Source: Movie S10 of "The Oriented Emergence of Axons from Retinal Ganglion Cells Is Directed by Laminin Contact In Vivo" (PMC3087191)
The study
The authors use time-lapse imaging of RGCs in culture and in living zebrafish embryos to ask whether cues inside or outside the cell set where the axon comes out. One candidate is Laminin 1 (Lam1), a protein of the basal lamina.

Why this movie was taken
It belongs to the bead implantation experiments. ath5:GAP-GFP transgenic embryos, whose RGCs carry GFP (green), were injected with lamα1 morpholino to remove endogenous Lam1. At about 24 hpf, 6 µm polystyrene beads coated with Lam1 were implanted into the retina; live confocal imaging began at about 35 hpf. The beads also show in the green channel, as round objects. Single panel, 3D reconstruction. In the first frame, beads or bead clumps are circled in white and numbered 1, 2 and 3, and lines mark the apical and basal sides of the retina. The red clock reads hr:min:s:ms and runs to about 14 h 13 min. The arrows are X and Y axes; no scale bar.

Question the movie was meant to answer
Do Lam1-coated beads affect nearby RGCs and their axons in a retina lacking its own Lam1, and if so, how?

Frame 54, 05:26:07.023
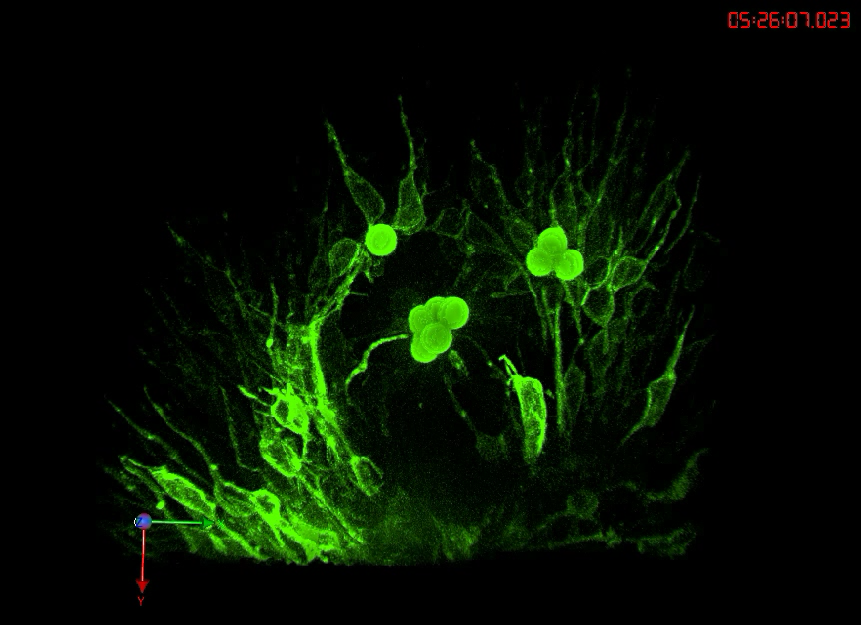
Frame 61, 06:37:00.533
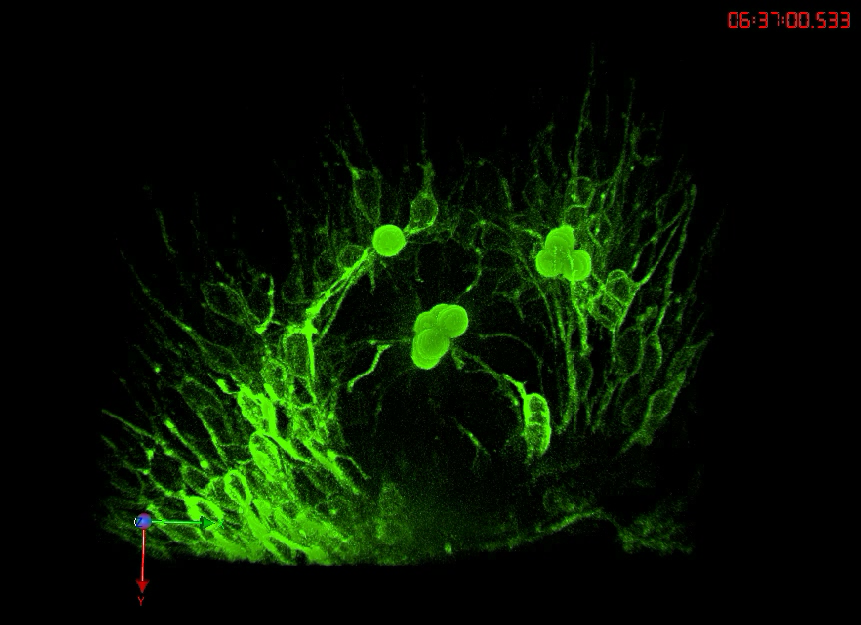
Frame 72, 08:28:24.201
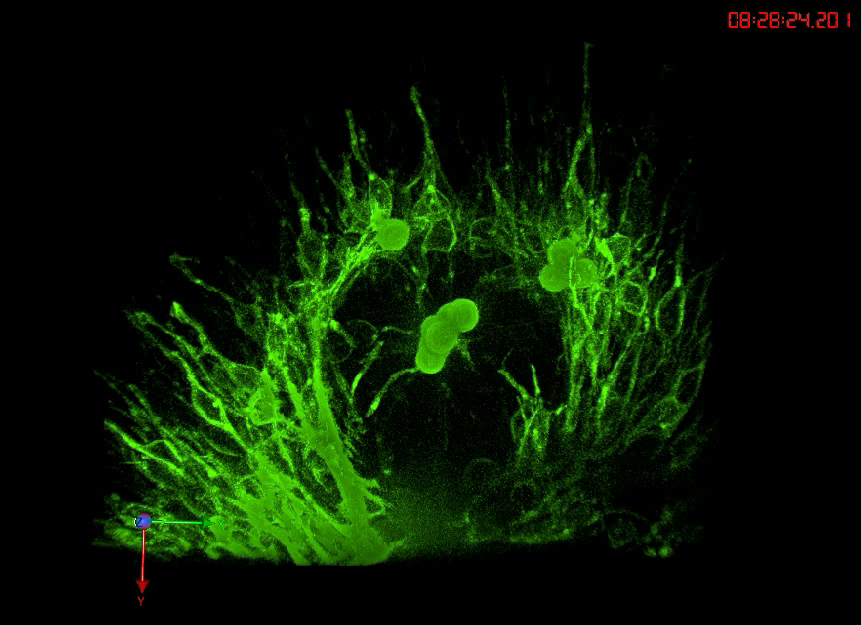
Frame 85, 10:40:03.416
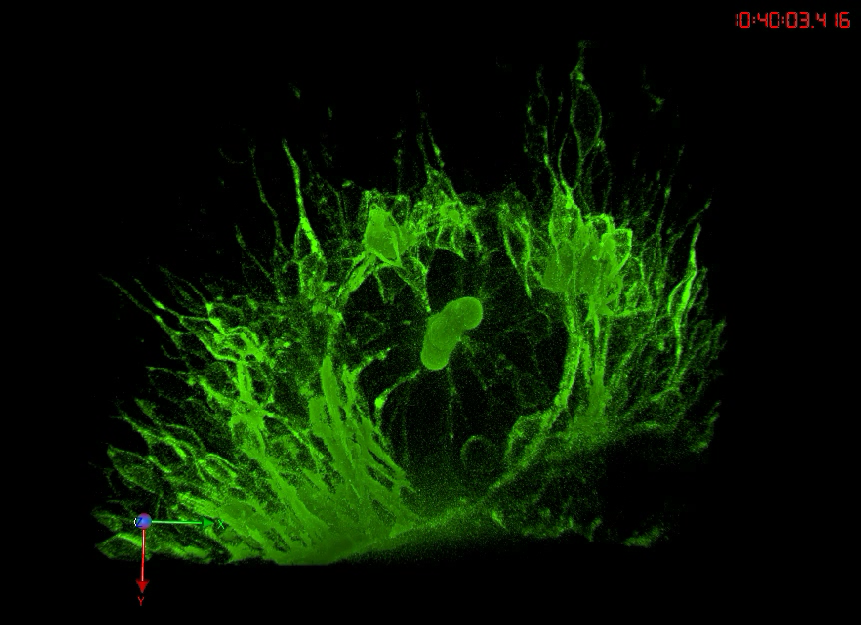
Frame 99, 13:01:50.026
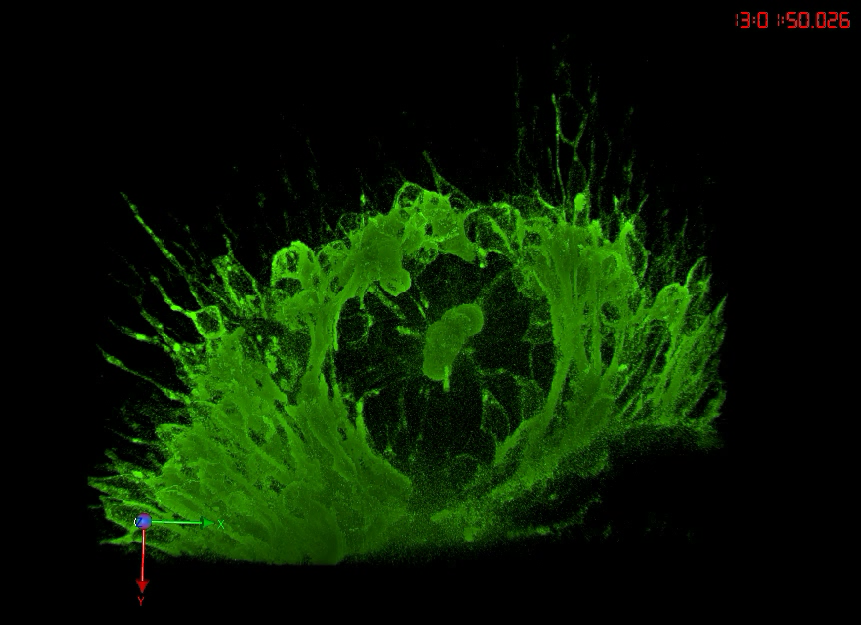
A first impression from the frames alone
A neurite stays on or beside the Lam1 clump for hours with no visible cell body, and its bright free end points away from the beads. Seen: around 3 h 34 min to 4 h 35 min the curved neurite runs from clump 2 back toward labelled cells. From about 5 h 30 min its bright part ends freely on the basal side, while the other end meets or nearly meets the beads. Similar curved neurites persist in this place until about 12 h, often with a thick, bright basal end, and two run side by side for a time. Inference: this is either (a) a neurite broken from its cell but held by Lam1 and surviving for hours, or (b) an axon whose growth cone is the bright basal end, so it grows away from the bead and its base is near or behind the clump. Option (b) would reverse the usual reading of cells reaching for Lam1 and would bear directly on axon emergence. A dim parent process or replacement by other neurites remains possible.

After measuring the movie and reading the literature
Seemingly ownerless nerve fibre probably has hidden parent
Nerve-cell processes beside laminin beads sometimes seem to float free with a bright end pointing away, but there are at least three of them in turn, one of the three shows a cell body at its far end in two earlier frames, and an axon not attached to any laminin bead shows similar apparent gaps.

The question was whether a neurite beside Lam1 clump 2 lives for hours without a cell, or grows away from the beads, which would matter for where axons come out.

The tests that would settle it cannot be run here: tracing in the z-stacks, and a polarity marker. One test that I could run went against part of my reading. Compared with dark points at the same distance from labelled tissue, the neurites' basal ends are more strongly linked to that tissue in only 2 of 22 frames. The joins I describe are therefore seen by eye, and free ends at frames 63-66 stand as seen.

The neurites are real, but they are not one neurite. N1 is present by frame 42, loses the clump at about frame 70 and withdraws its bead-side end. N2 appears as a faint strand at about frame 61-62, brightens and stays joined to the clump. N3 is a stub that comes and goes between 68 and 84. The later part of the finding joins different processes.

A cell body is visible for 1 of the 3, in two frames. At 48 and 49 a dim round soma is continuous with N1's basal end. N1's bead-side end later branches and is the end that lets go, as a distal tip would. So N1 most likely reached toward the beads from a basal cell. I did not follow that soma into the later frames, so this is inferred. For N2 and N3 no soma is seen.

Apparent gaps need neither breakage nor Lam1. On the BSA side of Movie S11, one axon looks broken in some frames and whole in others. In seven of eight measured frames its dim shaft is above shifted background paths, though not at every point; in the eighth the trace failed. A dim cell beside clump 2 likewise has a process several times brighter than its soma. The authors cropped stacks and used 3D Opacity rendering, which could hide a parent.

N2 may instead be an axon bent at the beads. Movie S12 shows that shape, with a thin link from the soma to the bead and a brighter growth cone pointing away, and the text reports growth cones leaving Lam1 beads basally. N2's tip hardly moves over frames 62-77, which speaks against it; but if true it is the paper's own result. Figure 6C shows these neurites without comment. Survival of a cut piece for about three hours would also be ordinary.

I conclude, at about 70%, that the ownerless look is mainly a matter of visibility. Its cause is untested, and the conclusion covers only these three neurites.

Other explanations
(a) Axon bent at the bead and growing basally, soma elsewhere (about 15%, N2 only). For: the Movie S12 still shows just this, with a thin dim link from soma to bead and a brighter growth cone pointing basally away from it (Fig. 6D); N2 stays joined to the clump, brightens basally and by eye reaches the wall late. Against: its tip barely moves over 62-77; no soma is seen. This is the paper's own finding, not a reversal of it.
(b) Severed neurite held by Lam1 (about 10%). For: free ends at N1 57-59 and 63-66 with no detectable link at 63-66; N3 isolated at 74-80 and then lost. Against: N1 lets go of the bead yet stays visible to about 78; by eye its basal end meets the wall; gaps also occur in an attached axon. Survival of a few hours would be ordinary: cut zebrafish lateral line axons stay intact about 3 h (PMC3780720).
(c) Other labelled processes overlapping in projection (about 5%). Needs z-stacks.

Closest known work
Nearest: PMC3087191 (opened, source): same beads and cells; axon bends at a Lam1 bead and its growth cone leaves basally. Left over: only that no soma is seen for two of the three neurites here, which is not evidence of a new behaviour.
PMC5561127 (opened, passages): zebrafish olfactory axons lengthen as somata move from anchored tips. Similar geometry; no beads, somata visible.
PMC3780720 (opened, passages): severed zebrafish axons intact about 3 h; laser-cut lateral line, no Lam1.
PMC1636330 (opened, passages): zebrafish RGC polarization, apical retraction and basal axons; no beads.
PMC2278142 (search result only, not opened): laminin-α1 and initial axon direction in zebrafish nucMLF.

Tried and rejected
My own earlier claim that measured links prove the basal joins: withdrawn, because with a distance-matched null only 2 of 22 frames stand out. That null is strict, since dark points also route along labelled tissue. The first positive control failed (5-12) because its search missed the soma; aimed at the soma it passes in 3 of 4 frames, with frame 56 equal to its null maximum. A first version printed nothing. Repeated frames in 41-106: rejected, every frame differs from the last. Display level rises (mean 17 to about 32), so brightness over time was not read as biology. The 3D rotation was too crowded to trace. Searches for soma-less neurites on laminin found none.

